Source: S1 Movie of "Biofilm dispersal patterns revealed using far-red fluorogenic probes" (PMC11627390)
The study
The authors label bacteria with a fluorogen-activating protein, which makes a far-red dye fluoresce and does not need oxygen to mature, so that they can film Vibrio cholerae biofilms for many hours and study dispersal, the process by which cells leave a biofilm.

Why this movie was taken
It is the representative wild-type example, with no dispersal or matrix gene deleted. All cells constitutively make the protein dL5 in the periplasm, bound by the cell-impermeable dye MG-2P, so magenta marks the cell periphery; cells outside the biofilm carry the label too. The biofilm grew undisturbed on glass in static M9 medium at 30°C. Left panel: one x-y slice. Right panel: x-z projection (side view). Spinning-disc confocal stacks, 100× objective, 10 min apart according to the paper; the printed clock runs from 00:00 to 14:00 h. The paper sets time zero of dispersal at peak biofilm biomass, but does not say whether this clock does. Scale bar 10 µm (left panel).

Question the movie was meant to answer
How do the cells and the overall shape of a wild-type biofilm change over the dispersal period, and does this differ between regions?

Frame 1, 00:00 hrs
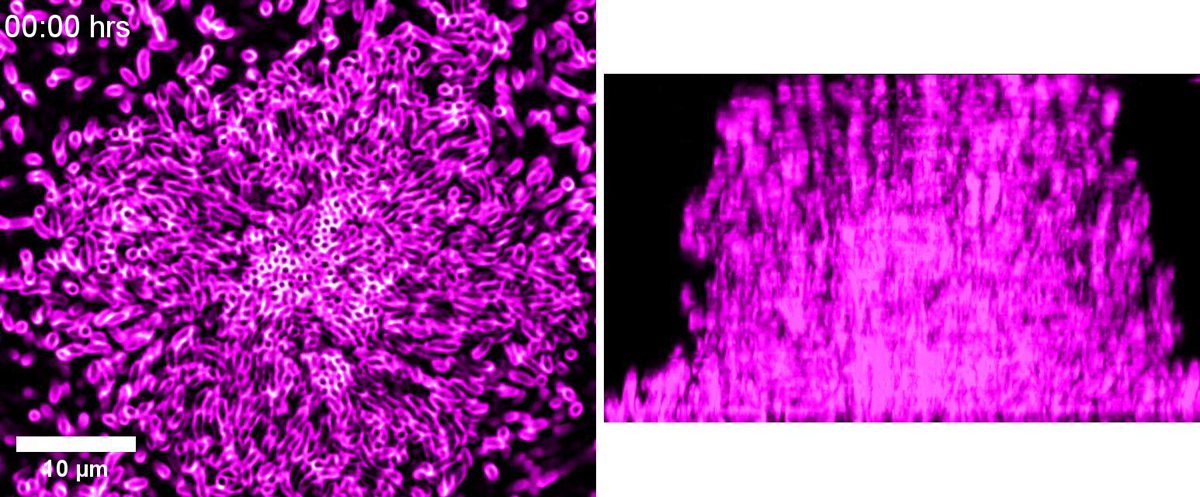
The system is a mature clonal community of *Vibrio cholerae*, curved rods that stayed together after division. From other work, high cyclic-di-GMP drives secretion of a matrix of the polysaccharide VPS and proteins: RbmA links cells to one another, while Bap1 and RbmC help anchor the cluster to surfaces. As nutrients run down and cell density rises, starvation and quorum-sensing signals lower matrix production, and enzymes such as the VPS-cleaving lyase RbmB (PMC11637428) and the protease LapG, which cuts cell-surface adhesins (PMC7768729), help cells get free. The movie tests where that release happens in an undisturbed wild-type biofilm. Only the cells are labelled, through periplasmic dL5, so the state of the matrix must be inferred from how they pack and move.

At this point the biofilm is intact and crowded. The slice passes about 3 µm above the glass, so its rim is the rim of the base. Core cells there stand nearly upright, cut across as small rings, while those around them lie flatter and point outward like spokes, an order that in other studies arises from growth pressure and surface adhesion (PMC8599862). Packing loosens toward the rim, where separate cells in mixed orientations surround the cluster; whether these have left it or never joined cannot be told from one frame. In side view, which matches a single vertical section through the middle, the community is a broad-based mound that reaches the upper limit of the imaged volume, so its true height may be cut off.

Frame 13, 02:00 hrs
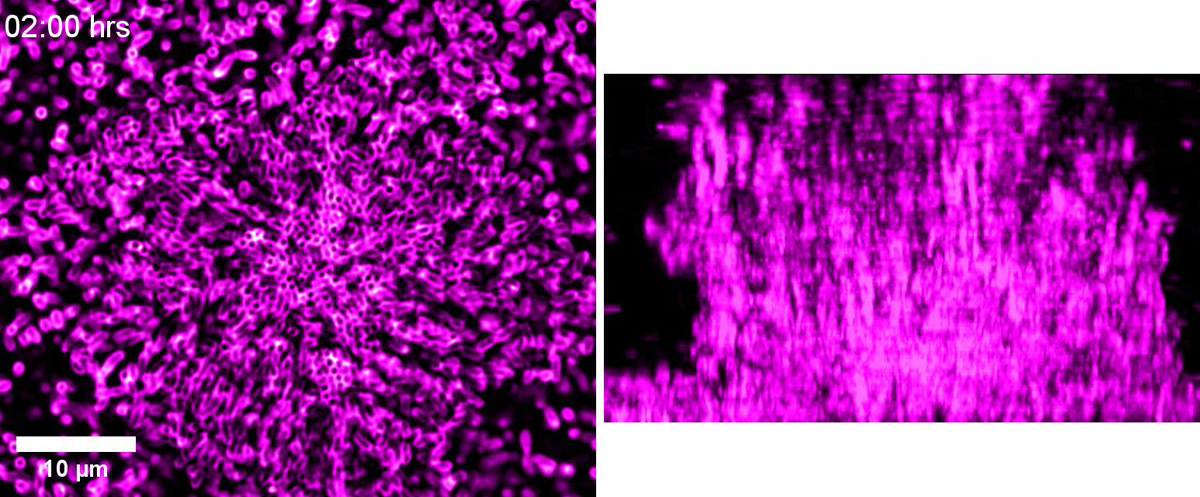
The biofilm first swells and then begins to loosen. For about 80 minutes its cells move outward together: the upper mound widens by roughly 7% and rises about 1.5 µm, the lower part widens about half as much, and cells fill more of the flanks until about 00:50. Growth or continued swelling of the matrix would do this, with the base probably held back by adhesion to the glass. The clock therefore appears to start before dispersal is under way.

Expansion then nearly stops and cells thin out at the rim and in the upper part. At the rim, cells that were tightly packed now sit apart with dark gaps between them. In side view the upper interior thins and one upper shoulder is partly lost, but the lower centre stays dense. Short horizontal streaks appear beside the mound and in its upper part from about 00:40 onward, probably cells moving fast enough to be caught in only one plane of the stack, so some are likely swimming free.

The spokes persist but are split by narrow radial gaps, and fewer core cells show as bright upright rings. Some separate cells look slightly shorter, which would fit starvation, when division outpaces growth. Swelling, weakened matrix links and shrinking cells could all open these gaps; without a matrix label the movie cannot separate them. The change is gradual, suggesting cells leave individually rather than by wholesale detachment.

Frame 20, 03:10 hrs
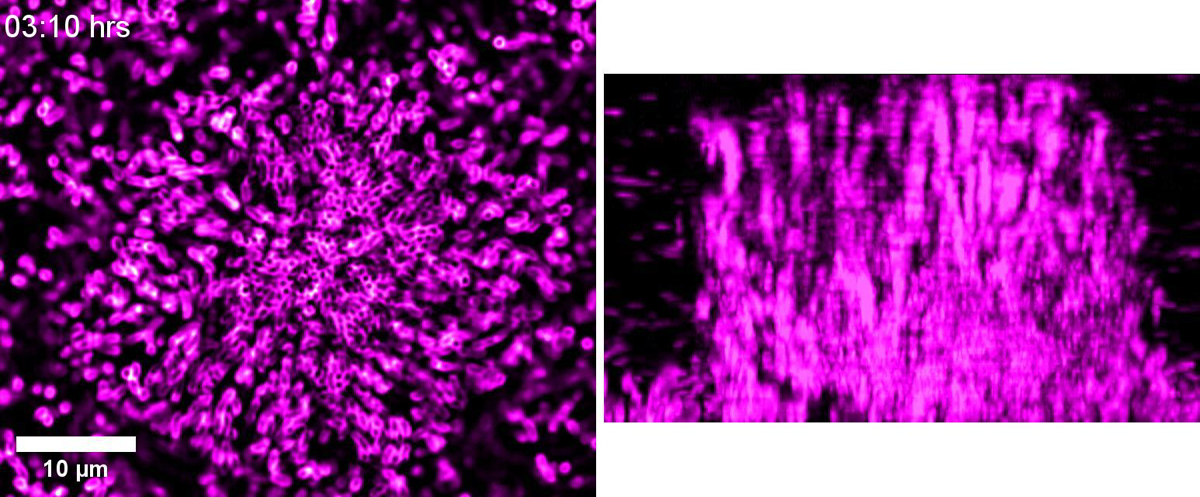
Dispersal is spreading inward while a cohesive core persists, and the loosening biofilm begins to shrink onto itself. From about 02:20 the remaining cells move inward, narrowing the sectioned mound by 3–4% by 03:10, and upper cells start to settle from about 02:40. This compaction could follow a fall in internal pressure once growth and matrix secretion stop; in other work, matrix osmotic pressure swells *V. cholerae* biofilms during active growth (PMC5569112). A network contracting or sagging as cells leave it would look the same.

Cells in the spokes now stand apart as individuals, and tight packing is largely confined to the centre, where small cell outlines still touch. In side view the upper part splits into upright columns separated by widening gaps (axial blur exaggerates their length), so loosening also reaches into the interior. The lower core stays dense, though the thin layer on the surrounding glass becomes patchier.

A clump on one flank narrows, separates from the mound by 02:50, fades and is gone by 03:10; whether it drifted off or lost its cells in place is unclear. The streaks beside the mound multiply, consistent with more free-swimming cells.

Regional differences in matrix age, composition or enzymatic loosening could explain the resistant core, but so could simple confinement by neighbours.

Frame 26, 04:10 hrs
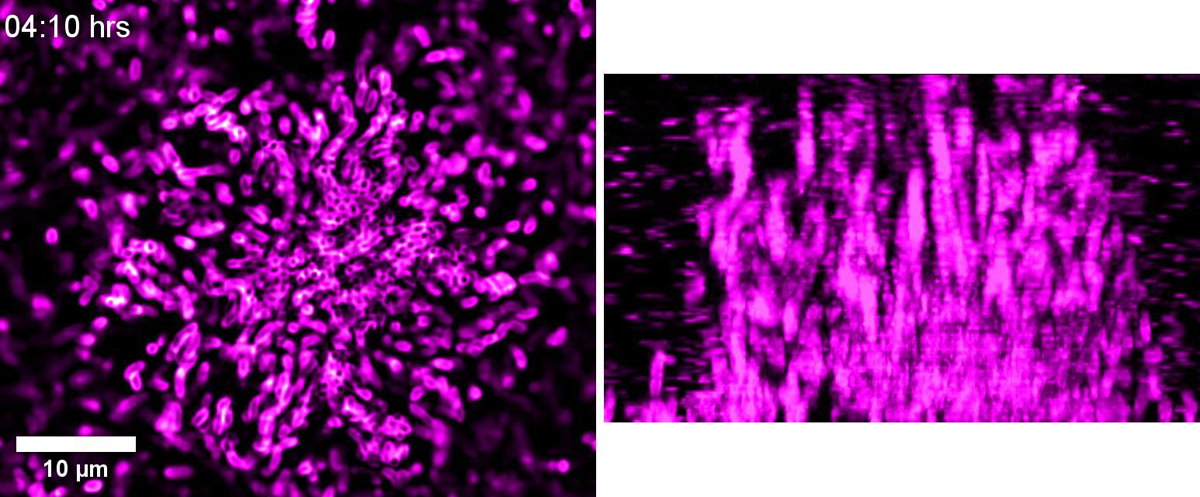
Cell departure is becoming patchy while the biofilm as a whole keeps compacting. The cells that remain move inward, narrowing the sectioned mound by a further 3% or so, and upper cells continue to settle. Neighbouring parts of the rim lose cells at different rates, so the nearly round outline breaks into lobes. Between lobes, gaps cut in toward the core, while the cells left behind stay in radial files or small clumps. On one flank, several clumps hold roughly the same place through the hour as cells around them disappear. These clumps are exposed yet remain, which weakens confinement as the sole explanation for retention. Stronger residual matrix links or slower local matrix breakdown are likely alternatives. Inward movement of cells still separated by gaps also suggests that an unlabelled network connects them.

In side view the upper interior opens further and its columns stand apart, but the lower centre stays dense, probably held by neighbours and surface adhesion. Cells outside look increasingly smeared, and streaks remain abundant beside the mound, consistent with swimming, though out-of-focus cells would blur too. The core is still cohesive, but its upright cells now form a smaller, more irregular patch.

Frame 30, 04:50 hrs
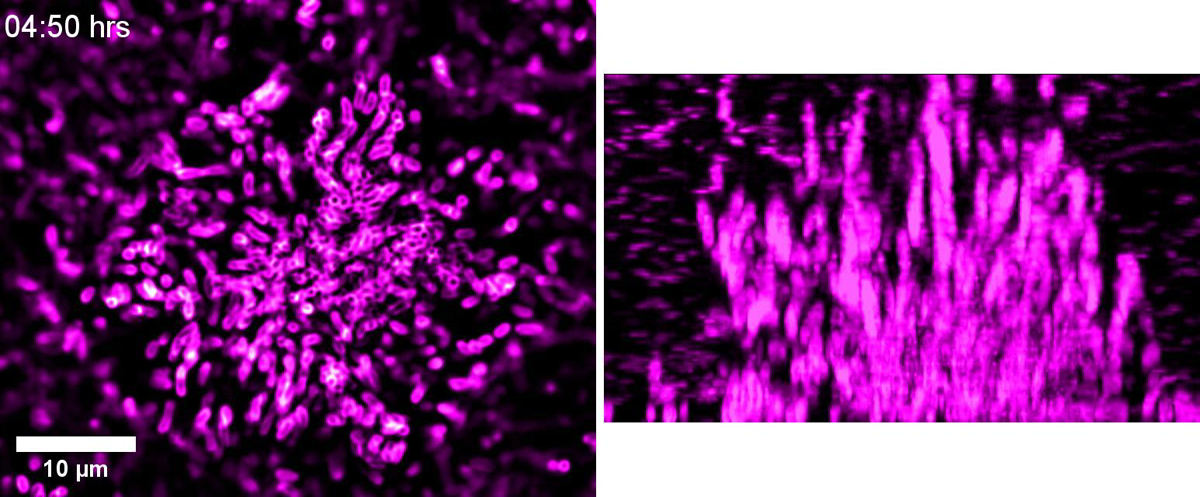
Dispersal is now eating into the flanks at several heights, and what remains is increasingly a set of separately held cell groups. On one upper flank in side view, a column of cells thins steadily to a narrow strand by 04:40, then breaks into fragments by 04:50. That sequence fits one-by-one departure until too few links remain to hold the rest.

Lower on the same side, cells several micrometres above the glass disappear by 04:50 while both the cells above them and a thin layer on the glass stay, leaving a recess between. The overhanging cells are therefore probably held sideways by neighbours and residual matrix, while surface adhesion still retains the basal layer beneath.

Compaction is nearly complete: since about 02:20 the held cells have drawn inward by roughly 10% in the upper mound and 6% in the lower part, and upper cells have settled by about 1.7 µm. The smaller change below fits a base anchored to the glass. In the slice, gaps between lobes widen and the rim thins, yet compact clumps and files of cells persist for the full 40 minutes. This supports locally uneven matrix breakdown, though differences in the cells themselves remain possible.

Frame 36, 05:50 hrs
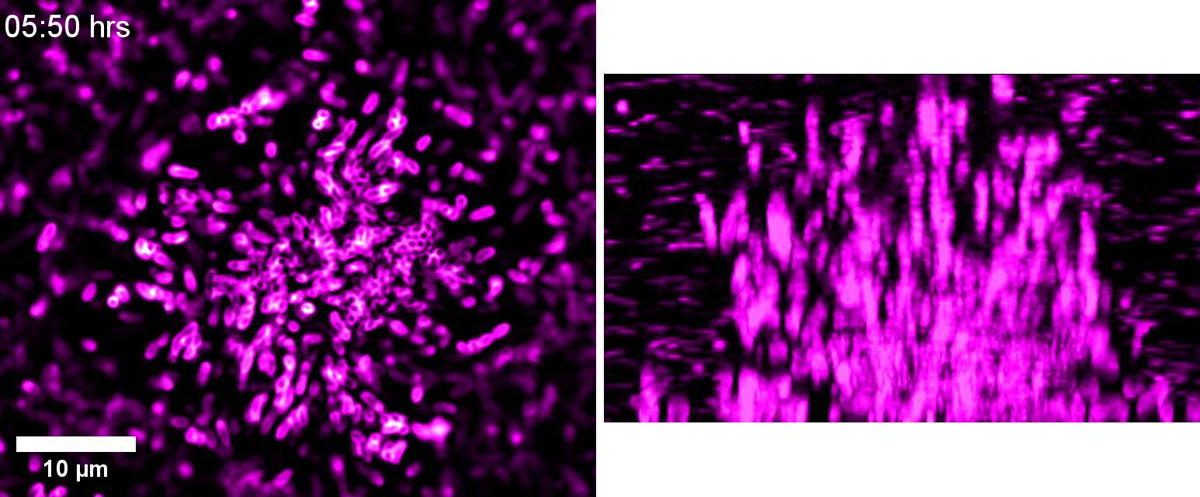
Dispersal is now removing some of the cell groups that had resisted it, so retention looks temporary and local. On one side of the rim, a compact clump holds its place through 05:10, then is gone by 05:20. Just beside it, a short chain of cells stays put for the whole hour. The clump's abrupt loss suggests that its last links to the biofilm failed together, although its cells could have left singly between frames. The long curved file at another edge keeps its shape until about 05:20, then breaks into separated cells, with gaps spreading inward along it.

In side view, one flank loses its outlying lower column by 05:00. On the opposite flank, the overhanging cells separate further from their neighbours yet remain in place, probably tethered by residual matrix that is not labelled here, or by cells at another depth.

The core and lower centre remain cohesive. Such different fates among similarly exposed cells favour local differences in attachment over exposure alone.

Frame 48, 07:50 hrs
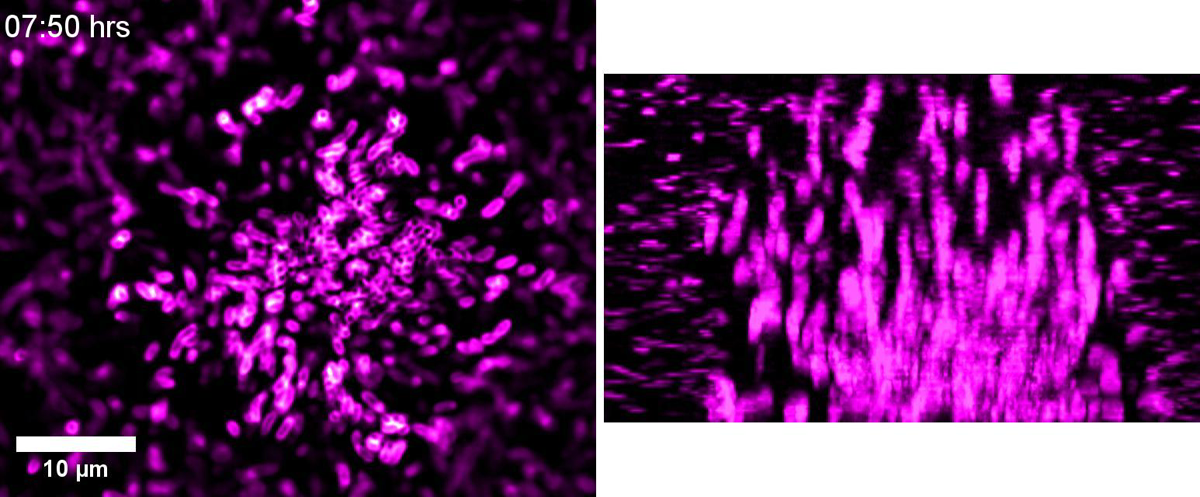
Net cell loss has slowed, and the remaining biofilm is thinning from within rather than shrinking in outline. Many exposed survivors stay in place for the full two hours, including the short curved chain at one edge and the clump at the opposite end of the spokes. Their persistence fits a subset held by matrix that is broken down slowly or not at all, although cells that never switch on the dispersal programme would look the same.

Inside, gaps widen where the spokes meet the core, while a patch of upright cells beside them stays tightly packed. In side view the upper columns thin, but the lower centre remains dense. The overhanging flank cells hold their height as the space beneath them clears, strengthening the case for lateral tethering.

Some clumps around the rim and near the glass come and go, so probably include passing or briefly attached cells; disappearance there is not always dispersal from this biofilm.

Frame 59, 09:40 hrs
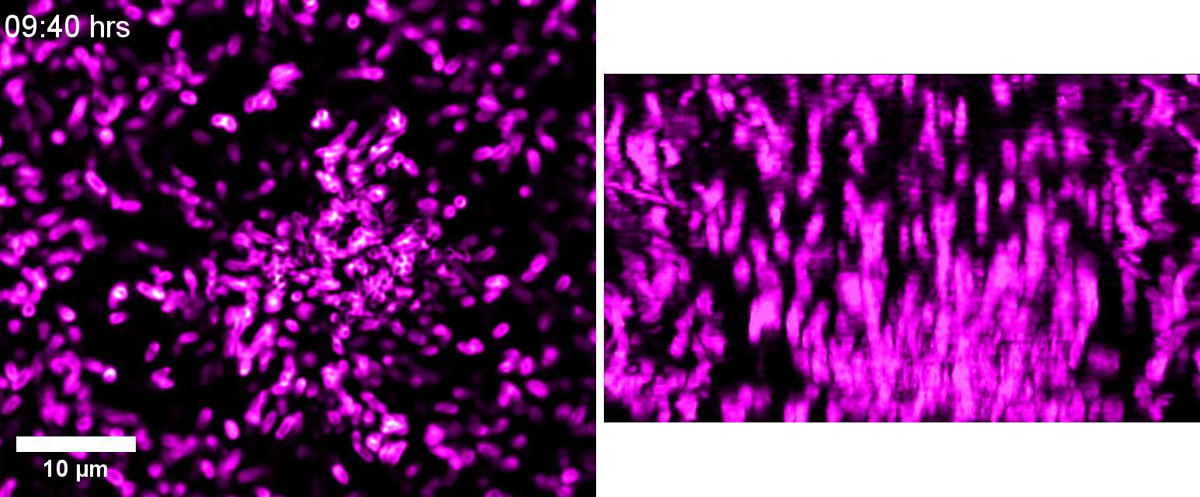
The free cells around the biofilm lose most of their sustained swimming within about 20 minutes, and the fluid briefly empties on the way. Through 09:20 they are faint, smeared shapes or single-plane streaks. At 09:30 nearly all are gone: they fill about 2% of the fluid beside the mound, against about 10% before, while held cells keep their places and brightness, so neither focus nor label loss explains it. By 09:40 sharply resolved short rods and thick, wavy columns fill about half of it. A cell that stays nearly in place while successive planes are taken would leave such a trace and occupy more of the section, with the waviness suggesting slow drift.

Where the swimmers went at 09:30 is unknown; they may have moved toward better conditions, or the fluid may have shifted. In the same study's ΔlapG, ΔrbmB and ΔcheY biofilms, streaks also give way to wavy traces within 10–20 minutes, without an emptied frame. The slowing therefore probably has a culture-wide cause, perhaps oxygen or energy depletion weakening the sodium-driven flagellar motor. Flagellar loss is another possibility, since starvation makes related bacteria shed flagella and *V. cholerae* carries matching relics (PMC6424402).

The biofilm shows no matching burst of release. A short rim chain breaks up by 08:30 as its middle is lost, but the overhanging flank cells and dense lower centre hold position, so retention remains stable here.

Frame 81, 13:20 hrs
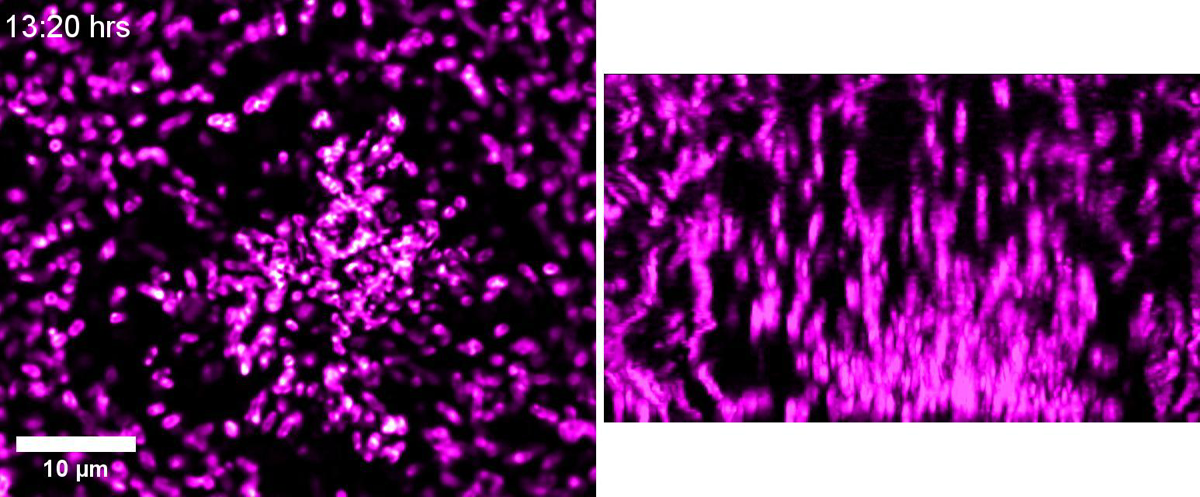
Dispersal has nearly stalled, leaving a residual biofilm that no longer sheds many cells. Over nearly four hours the lower centre stays dense, the overhanging flank cells hold their place, and isolated cells at the spoke tips barely move. Few losses are seen among the fixed cells, though the upper columns thin a little. A clump beyond the spokes changes shape from frame to frame, so drifting cells probably gather and leave there.

The motility loss lasts: free cells stay sharply resolved and still leave wavy traces through the planes, rearranged in each frame, so they drift rather than stick. In the slice they almost never enter the zone among and around the survivors: they occupy 1% or less of the space within about 13 µm of the centre, against about 20% farther out. Unlabelled matrix probably still fills the space vacated by departed cells. In other work, VPS excludes cells that no longer make it (PMC11695861). That would also explain how widely spaced survivors stay fixed.

Many remaining cells look slightly smaller, mostly by about 11:00, and prolonged starvation could cause this. Depleted cells may lack the energy to swim away or to make matrix-degrading enzymes, so retention need not reflect matrix alone.

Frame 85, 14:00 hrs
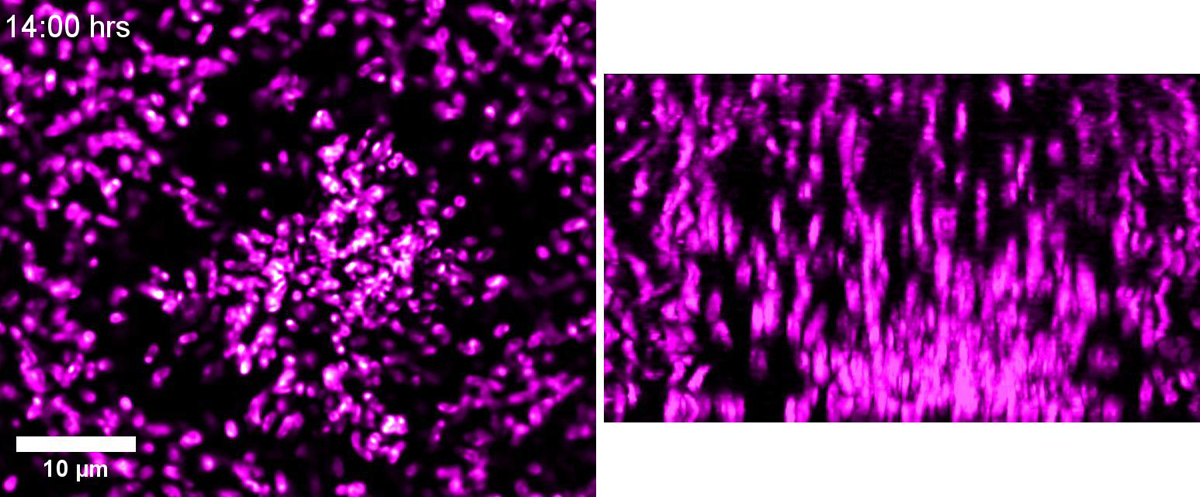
The residual biofilm has effectively stopped dispersing. Over these 40 minutes the dense lower centre, the overhanging flank cells and the exposed cells at the spoke tips keep their places. The free cells rearrange in every frame and leave wavy traces through the planes, so they still drift without regaining sustained swimming. That contrast shows the remaining cells are mechanically held, since neighbours in the same depleted medium move and they do not.

Drifting cells reach the outer margin and once, around 13:40, the space beneath the overhang, but otherwise they stay almost entirely outside the zone around the survivors. Near the glass this exclusion is nearly complete, while higher up, between the upper columns, traces enter more often. Leftover matrix may therefore be more continuous near the base and thinner or patchier above.

The movie thus ends with incomplete, regionally uneven dispersal: early loss from the rim and top, patchy retention, and a surviving base. Persistent matrix links, depleted energy or an unresponsive subset could each explain this remnant.

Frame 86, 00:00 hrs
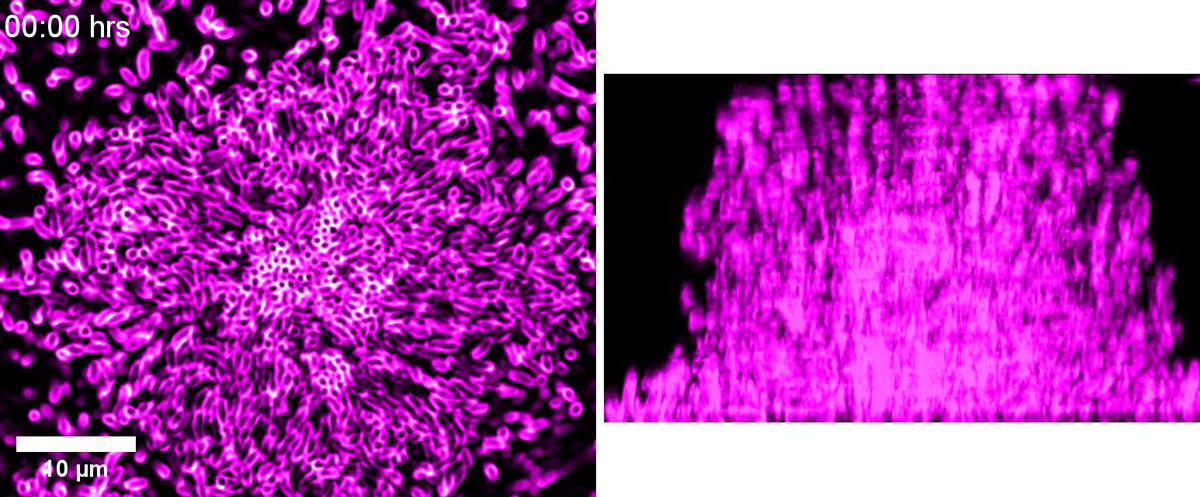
The biofilm has not regrown: the movie has looped back to its start, as the clock shows, so this jump is not a biological event. It does allow a direct before-and-after comparison. The starting mound is packed from the glass to the top of the imaged volume, whereas after 14 hours only a sparse scaffold remains above a dense lower centre. Survivors in the slice cluster around the original upright core, so early packing roughly predicts retention, though not for the isolated survivors on the flanks.

The fluid beside the starting mound is almost empty, with neighbouring cells mostly in a thin layer near the glass. My first note left their origin open; most were probably surface-attached rather than released. By the end, drifting cells fill all heights outside the old footprint, probably shed by this and neighbouring biofilms. Separate cells at the end are only slightly shorter than those at the start, so any shortening through starvation is modest.

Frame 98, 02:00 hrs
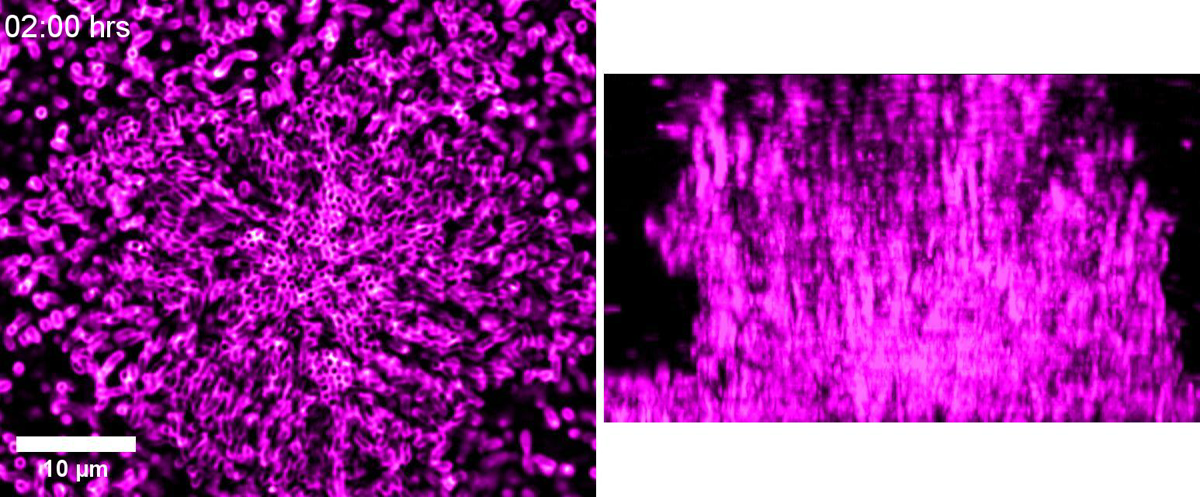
The movie is replaying its first two hours, so this is a second look at how dispersal begins. Cells probably become mobile inside the biofilm before much of its edge is lost. Between 01:00 and 01:20, as the outward expansion ends, the upper interior breaks into dark gaps and single-plane specks, as expected if cells shift between successive planes. Cells fill about 89% of it at 00:50 but 71% by 02:00, while the lower interior stays full; swelling that spreads the cells, and weaker signal at depth, could contribute. Clear streaks in the fluid begin around 00:40, and one upper shoulder largely disappears only after 01:40.

On the other flank, an outer column and the bulge below it persist while cells behind the column thin out. Release is therefore not simply outside-in, even at onset. Local loss of matrix links, or cells there switching programme earlier, could explain this. The bulge and the recess beneath it exist from the start, so not every overhang is carved by dispersal.

